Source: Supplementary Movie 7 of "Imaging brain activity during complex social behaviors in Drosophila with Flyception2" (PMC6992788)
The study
The authors build a system that tracks a freely walking adult fly by three reflective beads on a coverslip over a window in its head, and images brain calcium as it behaves.

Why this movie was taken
It tests two-colour imaging with an odor stimulus. One male carries GH146-Gal4, UAS-GCaMP6s and UAS-myr-tdTomato in olfactory projection neurons. Left to right: arena view (blue dot = tracked fly); fly view (three bright spots = beads); tdTomato (calcium-independent reference); GCaMP6s (brighter with more calcium); tdTomato overlaid with the GCaMP6s/tdTomato ratio in rainbow pseudocolour within the masked neurons. Head images are computationally rotated and centred so the fly faces the bottom. A green dot marks the 2 s ethanol pulse; air flows otherwise. A slashed-o symbol marks frames excluded for image quality. Arena about 44 × 40 mm; fluorescence recorded at 50 Hz. No clock is visible in the supplied frames; playback speed is unknown.

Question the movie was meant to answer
Does the calcium signal in these neurons change around the odor pulse, and what does the fly do?

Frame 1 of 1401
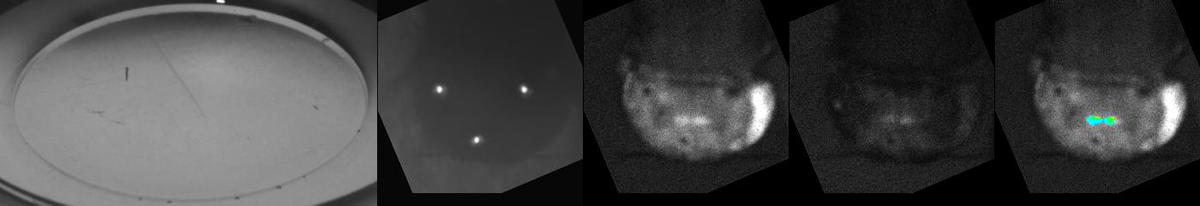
The projection neurons are the second stage of the fly's sense of smell. Receptor neurons in the antennae and maxillary palps send axons to the antennal lobes, where each glomerulus pools input from receptor neurons of the same type. Local neurons reshape that input, and the projection neurons carry it to the mushroom body, which supports learning, and the lateral horn, associated with innate responses. When they are excited, calcium enters and GCaMP6s brightens; membrane-bound tdTomato does not respond to calcium, so the ratio discounts much of the brightness change caused by head movement. The 2 s ethanol pulse will ask whether odor drives these neurons while the male is free to walk.

For now the neurons appear to be at baseline: no odor marker is visible, so the fly should be in clean air. Their paired signal straddles the midline, probably the two antennal lobes blurred together, bright in tdTomato but faint in GCaMP6s. The ratio is fairly even and, on a conventional rainbow scale, low to intermediate, consistent with modest resting calcium. The intense crescent at one side of the head lies outside the neuron mask and is probably eye or cuticle fluorescence. The male is against the far rim; one frame cannot show whether he is walking.

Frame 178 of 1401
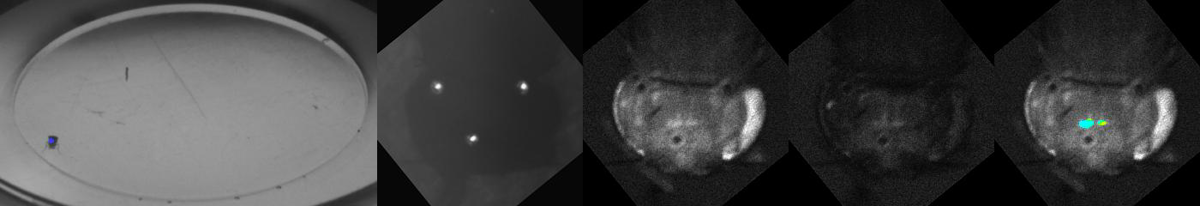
The male has explored along the arena's edge and has now paused, while his projection neurons stay at a clean-air baseline in both states. He followed the far wall, briefly mounting its rim, rounded the side and came toward the near edge, then stood almost still for about a second. Wall-following is common in flies in open arenas, where touch and vision probably guide them along the boundary.

No odor pulse is marked. The GCaMP6s/tdTomato ratio stays flat and low in the two lobes, differing by only about 1% between walking and standing, and the lobes themselves differ by only a few percent. So walking alone does not drive these neurons strongly in this male, which is a useful reference for the odor test to come.

As he stopped, tdTomato in the neurons faded along with GCaMP6s while surface details of the head sharpened, so the head or focal plane shifted rather than the calcium falling. The mask shrinks with that fading, and its small high patches at the lobe edges come and go, so they do not report a neural event.

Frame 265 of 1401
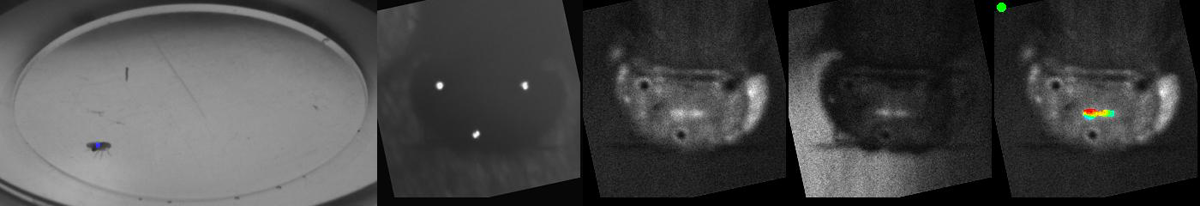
The ethanol pulse has begun, and the projection neurons respond with calcium entry in both lobes after a delay of roughly two thirds of a second. For about the first 0.6 s after the odor marker appears the male stays put and the ratio stays at its resting level; odor probably needs time to travel from the valve to his antennae. He then turns on the spot and walks away, and within the same tenth of a second or so the ratio starts to climb. Both lobes rise together at first, the one nearer the bright crescent then leads slightly, and by the latest frame both are about a fifth to a third above clean-air values.

Most of this rise is in GCaMP6s. tdTomato also brightens as he moves off, but only back to the level it had while he walked in clean air, where the ratio was low. Walking and the accompanying head movement therefore do not account for the size of the response. The odor could excite receptor neurons and prompt walking together, although movement and calcium start too close together to order, and the walk could be spontaneous.

Strong light beside the head in the GCaMP6s channel makes the latest frame less reliable, but the rise began before it.

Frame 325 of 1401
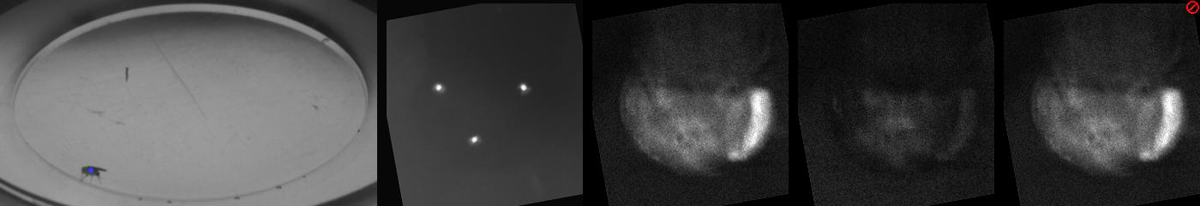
The projection neurons reach their strongest response late in the pulse and hold it just after, while the male makes a walking loop. He heads inward, curves toward the near edge while the odor is still marked, then reverses quickly along that edge as soon as the marker is off, ending near where he began. Odor loss makes walking flies turn and search locally in other work (PMC6103744), but meeting the edge could also explain one reversal.

The usable views late in the pulse and one just after it show a broadly high ratio across much of both lobes, about a third above the clean-air walking value. The glare beside the head is gone soon after the interval begins, yet the ratio keeps rising, so stray light did not create it. At matched tdTomato brightness GCaMP6s is clearly stronger than when he walked before the odor, and the tissue in front of the lobes does not change, so the rise belongs to the neurons rather than to gain or focus.

The signal does not drop when the marker goes off. Lingering odor, prolonged neural responses and slow GCaMP6s decay could all contribute. The final dimming affects tdTomato too and comes with blur, so it does not show calcium falling.

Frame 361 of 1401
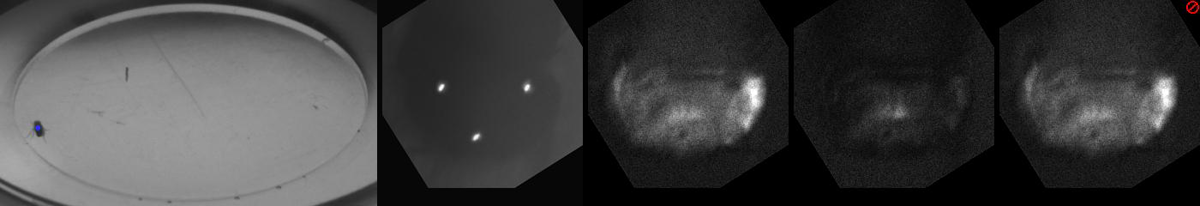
The projection neurons remain strongly loaded with calcium about a second after the pulse, as the male returns to stop-and-go walking along the boundary. He turns almost on the spot, walks along the near edge, stops briefly, then follows the curve toward the side of the arena. This resembles his wall-following before the odor, so nothing here requires an odor-driven search.

The ratio returns in four views and stays about 30% above the clean-air walking level, little below its peak. Calcium signals that outlast the odor have been recorded in projection-neuron dendrites labeled with the same GH146 driver (PMC5960692), and slow GCaMP6s decay or odor left in the chamber would prolong them further.

The two lobes now begin to part: the one nearer the crescent stays near its peak, while the other has started down. Before the odor they were almost equal, so fixed unequal expression is a poor explanation. Different sets of active glomeruli or slower decay on one side could produce it, but a change in head roll or focal depth cannot be excluded. As he walks on, the head blurs and the ratio is excluded again.

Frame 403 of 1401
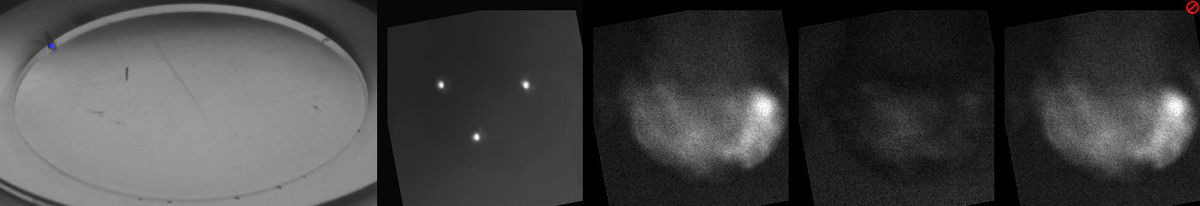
The male follows the wall from the side toward the far edge, while his projection neurons keep their post-odor calcium, now clearly uneven between the lobes. He swings out to the boundary, tracks it steadily, then makes little headway and turns to face outward, perhaps starting to climb the rim.

The combined ratio is still about 30% above the clean-air walking level roughly two seconds after the pulse. The lobe nearer the bright crescent is mostly high, about 45% above its own pre-odor value, while the other is low to intermediate and only about 15% above its own. This split holds across several views as he walks, so it is not a flicker, and it was absent before the odor.

Most fly olfactory receptor neurons project to both lobes (PMC6629933), so a purely one-sided input is not expected, although odor reaching one antenna more strongly does drive the projection neurons on that side harder. One lobe may be recovering faster, or head roll may expose different glomeruli on the two sides; one fly cannot decide. At the end, tdTomato and GCaMP6s blur together as he reorients, so the lost signal says nothing about calcium.

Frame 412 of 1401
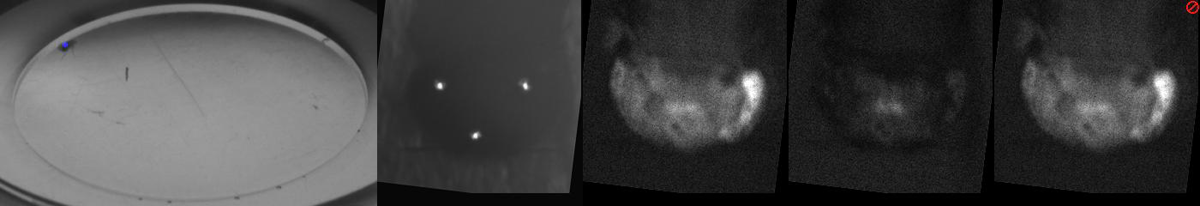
The male turns away from the rim and resumes following the boundary, while his projection neurons show GCaMP6s in both lobes again. He first swings his body around almost on the spot, then creeps and finally steps more quickly along the far wall, covering less than about a body length. The outward-facing stop was therefore brief and did not become a climb; he was probably probing the edge with legs and antennae before turning back along it.

As the head sharpens with the turn, the paired neurons reappear in tdTomato and GCaMP6s together, supporting the view that the preceding loss was blur rather than falling calcium. The colored ratio is withheld throughout, but GCaMP6s relative to tdTomato is still well above what it was in clean air, so the odor response has probably not ended. GCaMP6s is weaker in the lobe farther from the crescent although tdTomato is about equal there, so the difference between the lobes persists through the turn.

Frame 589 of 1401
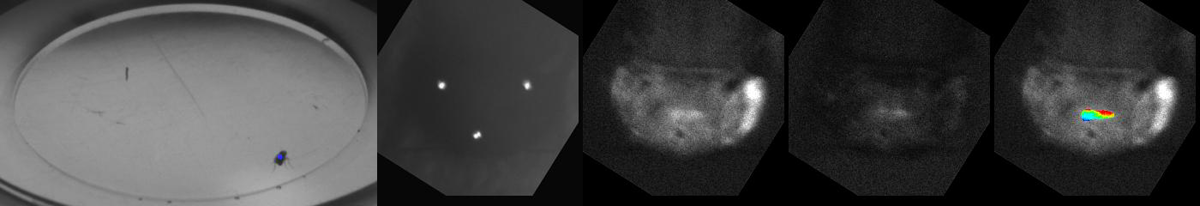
The male gives up wall-following and crosses the open floor, while calcium in his projection neurons declines slowly from the odor response. He first mounts the rim of the far wall briefly and steps down, then cuts through the middle toward the near side and heads back and forth along that edge. No odor marker appears, so spontaneous exploration is enough to explain the crossing, though lingering arousal from the odor is possible.

The ratio is available in many views here and falls from about 30% to about 20% above the clean-air walking level as he keeps moving fast, between roughly two and six seconds after the pulse. A decline during sustained walking argues that walking is not what keeps it high.

The lobe nearer the crescent stays high, while the other is low to intermediate and close to its pre-odor value. The split persists as he changes heading, which argues against odor or airflow reaching one antenna more. It arose only after the odor, so fixed illumination or expression does not explain it; slower recovery of one lobe, different glomeruli in view, or head posture remain possible. By the end, blur merges the lobes and the ratio becomes an oblique gradient.

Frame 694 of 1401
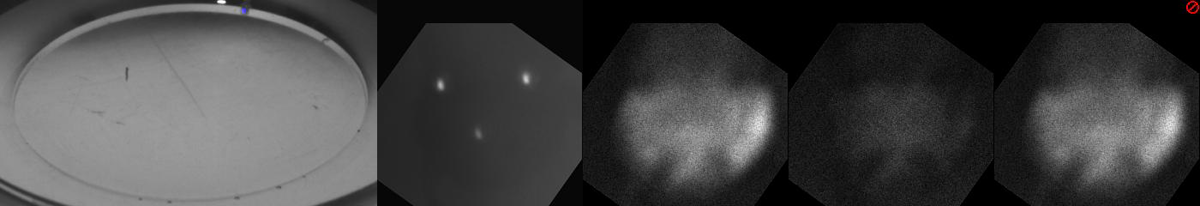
The male leaves the near side, walks steadily toward the far boundary and appears to step onto the rim, while calcium in his projection neurons keeps subsiding. He reaches the rim, follows it, seems to return briefly to the floor, then mounts it again. Unlike his earlier outward-facing stop, this looks like real climbing. Flies tend to climb upward and explore edges, and no odor marker appears, so spontaneous exploration is sufficient to explain it.

Several views on the floor and near the rim carry a ratio, now between about a tenth and a fifth above the clean-air walking level, six to eight seconds after the pulse. There is no new rise. The lobe nearer the crescent remains the higher one, but the gap is narrowing as the whole signal falls, as expected if it belongs to the decaying response.

The paired neurons blur at rim contact, sharpen in both channels when he is back near the floor, then vanish as the head and even the beads defocus. Tilting or rising out of the focal plane probably causes this, since calcium-independent tdTomato is lost too.

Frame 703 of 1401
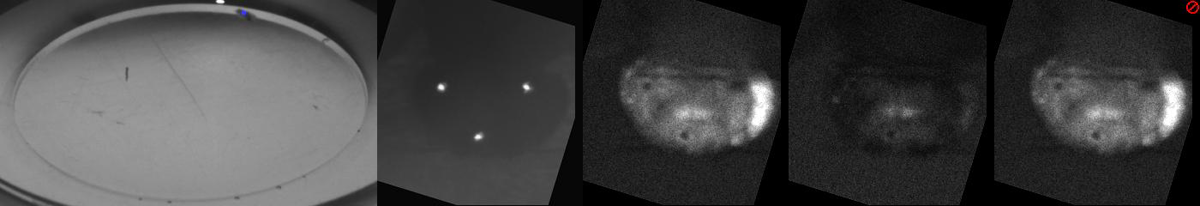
The male ends his climbing attempt by swinging round on the rim rather than going over it, and his projection neurons come back into view with no sign of a new response. His body first points outward across the rim, then pivots almost on the spot until it lies along the edge, slightly lower than before. As at his earlier outward-facing stop, he was probably testing the barrier with legs and antennae before turning back along it.

The beads sharpen first, while the brain fluorescence stays blurred until the turn is under way. Deeper tissue probably needs the head level and at the right height, so sharp beads alone do not guarantee a usable view of the neurons. Both lobes then reappear together in tdTomato and GCaMP6s as a short band across the midline, supporting the view that their disappearance was optical. No odor marker is present. The colored ratio is excluded, so these few frames give only a rough reading: GCaMP6s relative to tdTomato is still somewhat above its clean-air level and well below its level during the pulse.

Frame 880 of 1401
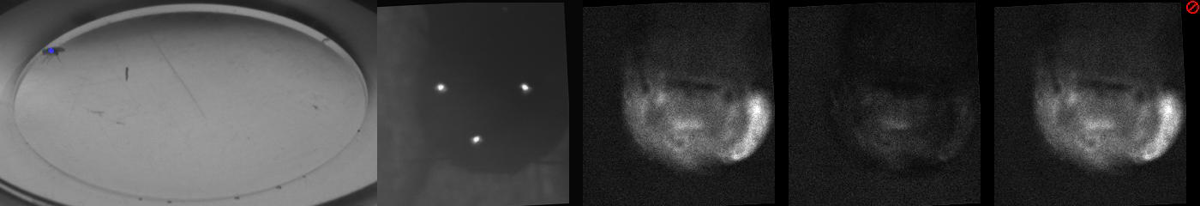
The male comes off the rim, crosses a short stretch of floor and rests for about two seconds, and his projection neurons return close to their clean-air level about eleven seconds after the pulse ended. While he stays still, the ratio falls steadily, from about 13% above the earlier clean-air value to about that value. High patches survive only at the rear edge and the outer end nearest the crescent.

Odor clearance and GCaMP6s decay fit this, because the fall continues the decline seen while he was walking. Rest and focus add to it: tdTomato also dims during the rest, and the ratio had been marginally lower when he stood still before the odor too.

He then turns and walks to the side wall. As he turns, the neurons brighten in both tdTomato and GCaMP6s with no odor marker present, and the ratio comes up by only about a tenth, far less than during the pulse. Movement onset in clean air thus brightens both channels through posture or focus but does not reproduce the odor response. At the wall, blur dims both channels.

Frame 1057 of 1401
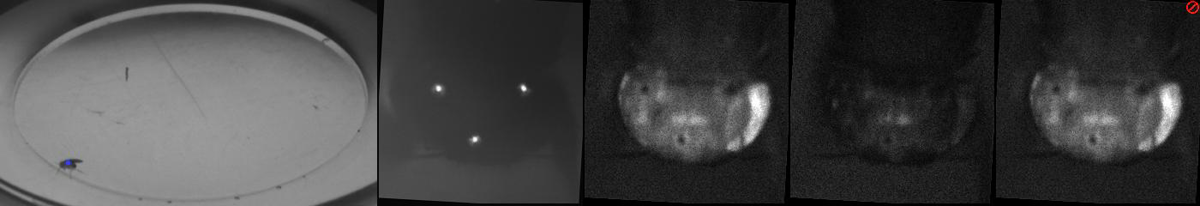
The male resumes wall-following, and his projection neurons keep a ratio near their clean-air level even as he moves, which strengthens the case that calcium has fallen since the odor response. He travels along the side wall, then slows as he rounds toward the near edge, turning his body but gaining little ground at the end. No odor marker appears.

In the usable views between movements the ratio stays about 5% above its value while he walked before the odor, against about a third above it during the pulse. The fall is therefore not just a consequence of rest. What small excess remains could be leftover response, a slow drift in focus, or bleaching of tdTomato.

The lobe farther from the crescent is low and back at its pre-odor value, while the other stays somewhat higher. That gap is about half its size soon after the pulse, so most of it has subsided with the response; the small remainder could be optical or a slower recovery on that side.

In between, blur dims both channels. Both lobes later sharpen as a pair in tdTomato and GCaMP6s, so that brightening alone does not show new activity.

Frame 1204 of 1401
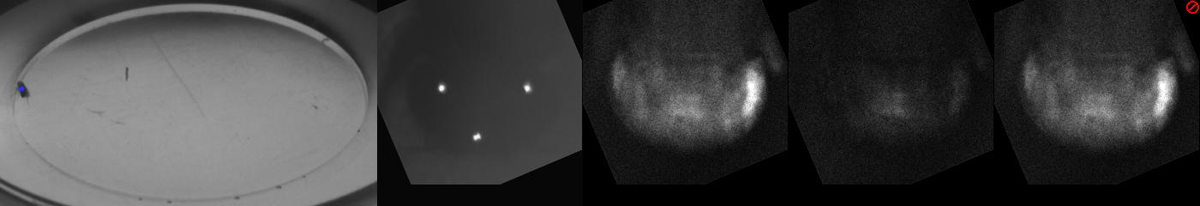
The male patrols the boundary again, and his projection neurons stay at a low to intermediate ratio, within about 5% of their clean-air walking level before the odor. He briefly doubles back along the near edge, turns round, then follows the wall to the side in fits and starts and slows there, still turning. No odor marker appears, so touch and vision guiding him along the wall probably suffice.

Several usable views, along the near edge, on the walk and at the side wall, show a ratio that grades from higher at the rear edge to lower at the front. Because a sharp view shows the gradient in both lobes, slight channel misalignment is a likely cause. The lobe nearer the crescent is still a little higher, by about the same small amount as in the preceding stretch.

In one blurred view at the side wall the mask also catches a spot away from the lobes, so tiny ratio patches are unreliable. At the end both channels blur, probably because his head tilts at the wall.

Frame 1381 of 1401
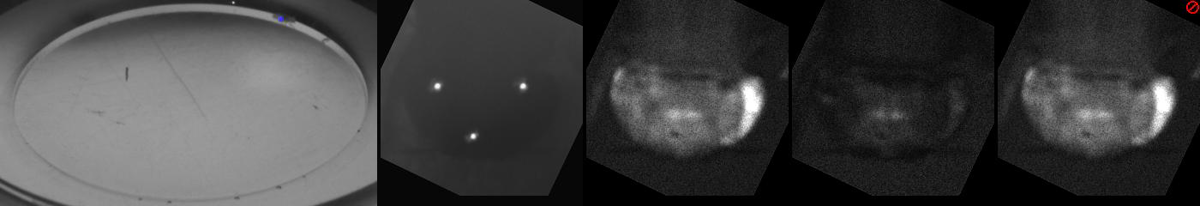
The male rests at the side wall, then walks to the far edge and along its rim, giving a clean-air test of what walking does to his projection neurons: it changes the ratio little. During the rest of about a second and a half the mask shrinks to small patches, low in the lobe farther from the crescent and mixed in the other, as head surface details sharpen and tdTomato from the neurons weakens.

Once he walks fast, both lobes brighten in tdTomato and GCaMP6s, and the ratio becomes broadly intermediate. It goes up by about a tenth, only to about the level of his other clean-air walks, whereas during the pulse it rose by more than 40% from rest. The crescent changes shape too, so a new head posture or focal depth probably contributes, although a small walking-related calcium change is possible. Movement onset alone therefore does not reproduce the odor response.

The lobes are closer to balanced here than soon after the odor, though the one nearer the crescent is still slightly higher. On the rim, the neurons stay visible in both channels while the ratio is withheld.

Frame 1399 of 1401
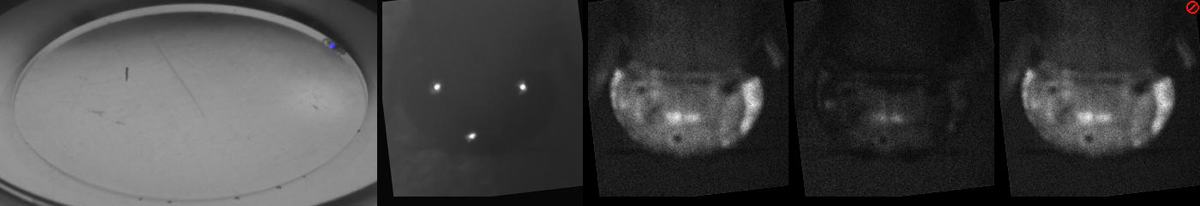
The male keeps walking along the rim from the far edge toward the side, turning with its curve, while his projection neurons show no return to the broadly high ratio seen during the pulse. No odor marker appears, so this looks like ordinary boundary exploration.

In the three sampled views where the ratio is available, the lobe farther from the crescent stays mostly low. The other goes from a tiny high patch to mixed, then mostly intermediate. The overall ratio is about 5% above its pre-odor walking value, and he walks throughout, so walking alone does not keep it high. Part of the frame-to-frame change in the nearer lobe follows the size of the mask and the focus, which suggests optics more than calcium.

Both lobes end sharp in tdTomato and GCaMP6s, but the ratio is excluded. Walking in clean air before and long after the pulse gives similarly low ratios, and two walking onsets in clean air gave only small rises. The movie therefore supports an odor response that built up during the pulse and subsided over about ten seconds, although one pulse in one fly has no air-only control.

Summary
Antennal-lobe projection neurons carry odor information, pooled by glomerulus from receptor neurons, to the mushroom body and lateral horn. Calcium entry during excitation brightens GCaMP6s, while tdTomato provides a calcium-independent reference. The odor marker lasts about 100 frames, so one frame is about 20 ms and the movie about 28 s. From frame 1 to 178 the male followed the wall and then paused, and the ratio stayed low in both states, with the lobes nearly equal. The ethanol pulse ran from about 202 to 300. The ratio stayed at rest until about 232, began to rise in both lobes as he turned and walked off, and by 268 to 325 was about a third above its clean-air walking level. He reversed along the near edge just after the marker went off. The response then subsided slowly: about 30% above at 361 to 475, 20% by 589, 10 to 15% by 740, and close to baseline by about 840, some eleven seconds after the pulse. Meanwhile he followed the wall, crossed the floor, climbed the rim several times and rested. From 880 onward the ratio stayed about 5% above the clean-air level, through both rest and fast walking. Posture and focus repeatedly altered both channels.

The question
Yes, the calcium signal changes around the odor pulse, with a cause that is probably the odor. The ratio rises about 0.65 s after the marker appears, peaks late in the pulse and just after it, and decays over roughly ten seconds. The tissue in front of the lobes does not change, and at equal tdTomato brightness GCaMP6s is about 35 to 40% brighter than before the odor, so gain or focus is not the main cause. Walking is not a sufficient cause either: fast walking in clean air before the pulse and late in the movie leaves the ratio low, and walking onsets near 847 and 1306 raised it only by about a tenth. The male was still when the odor came on, turned and walked away as calcium began to rise, looped, reversed when the odor ended, and resumed wall-following by 361. Whether the odor made him walk or turn is unclear, because this is one pulse in one fly without an air-only control, and calcium and movement began within about a tenth of a second of each other.

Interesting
1. The response outlasted the odor by about ten seconds. Odor lingering in the chamber, prolonged projection-neuron responses (seen in other work with the same driver, PMC5960692) and slow GCaMP6s decay could combine. Moderate confidence that it is real, low on which cause. Test by measuring ethanol at the fly with a photoionization detector and repeating with a faster indicator.

2. The lobes were almost equal before the odor, rose together, then parted: the lobe nearer the bright crescent stayed high while the other recovered within a few seconds, and the gap shrank as the response decayed. This timing argues against fixed expression or illumination. One lobe may recover more slowly, or different glomeruli may be in view because of head roll. Low to moderate confidence that it is neural. Test with a calcium-insensitive green reporter in the same neurons and by stimulating each antenna separately.

3. He left his resting place about 0.7 s into the pulse and reversed as it ended. Walking flies in other work speed up during an attractive odor and search locally when it is lost (PMC6103744), but he also paused, set off and turned without odor. Low confidence. Test with repeated randomized ethanol and air pulses, odor-arrival measurements, and projection-neuron silencing.

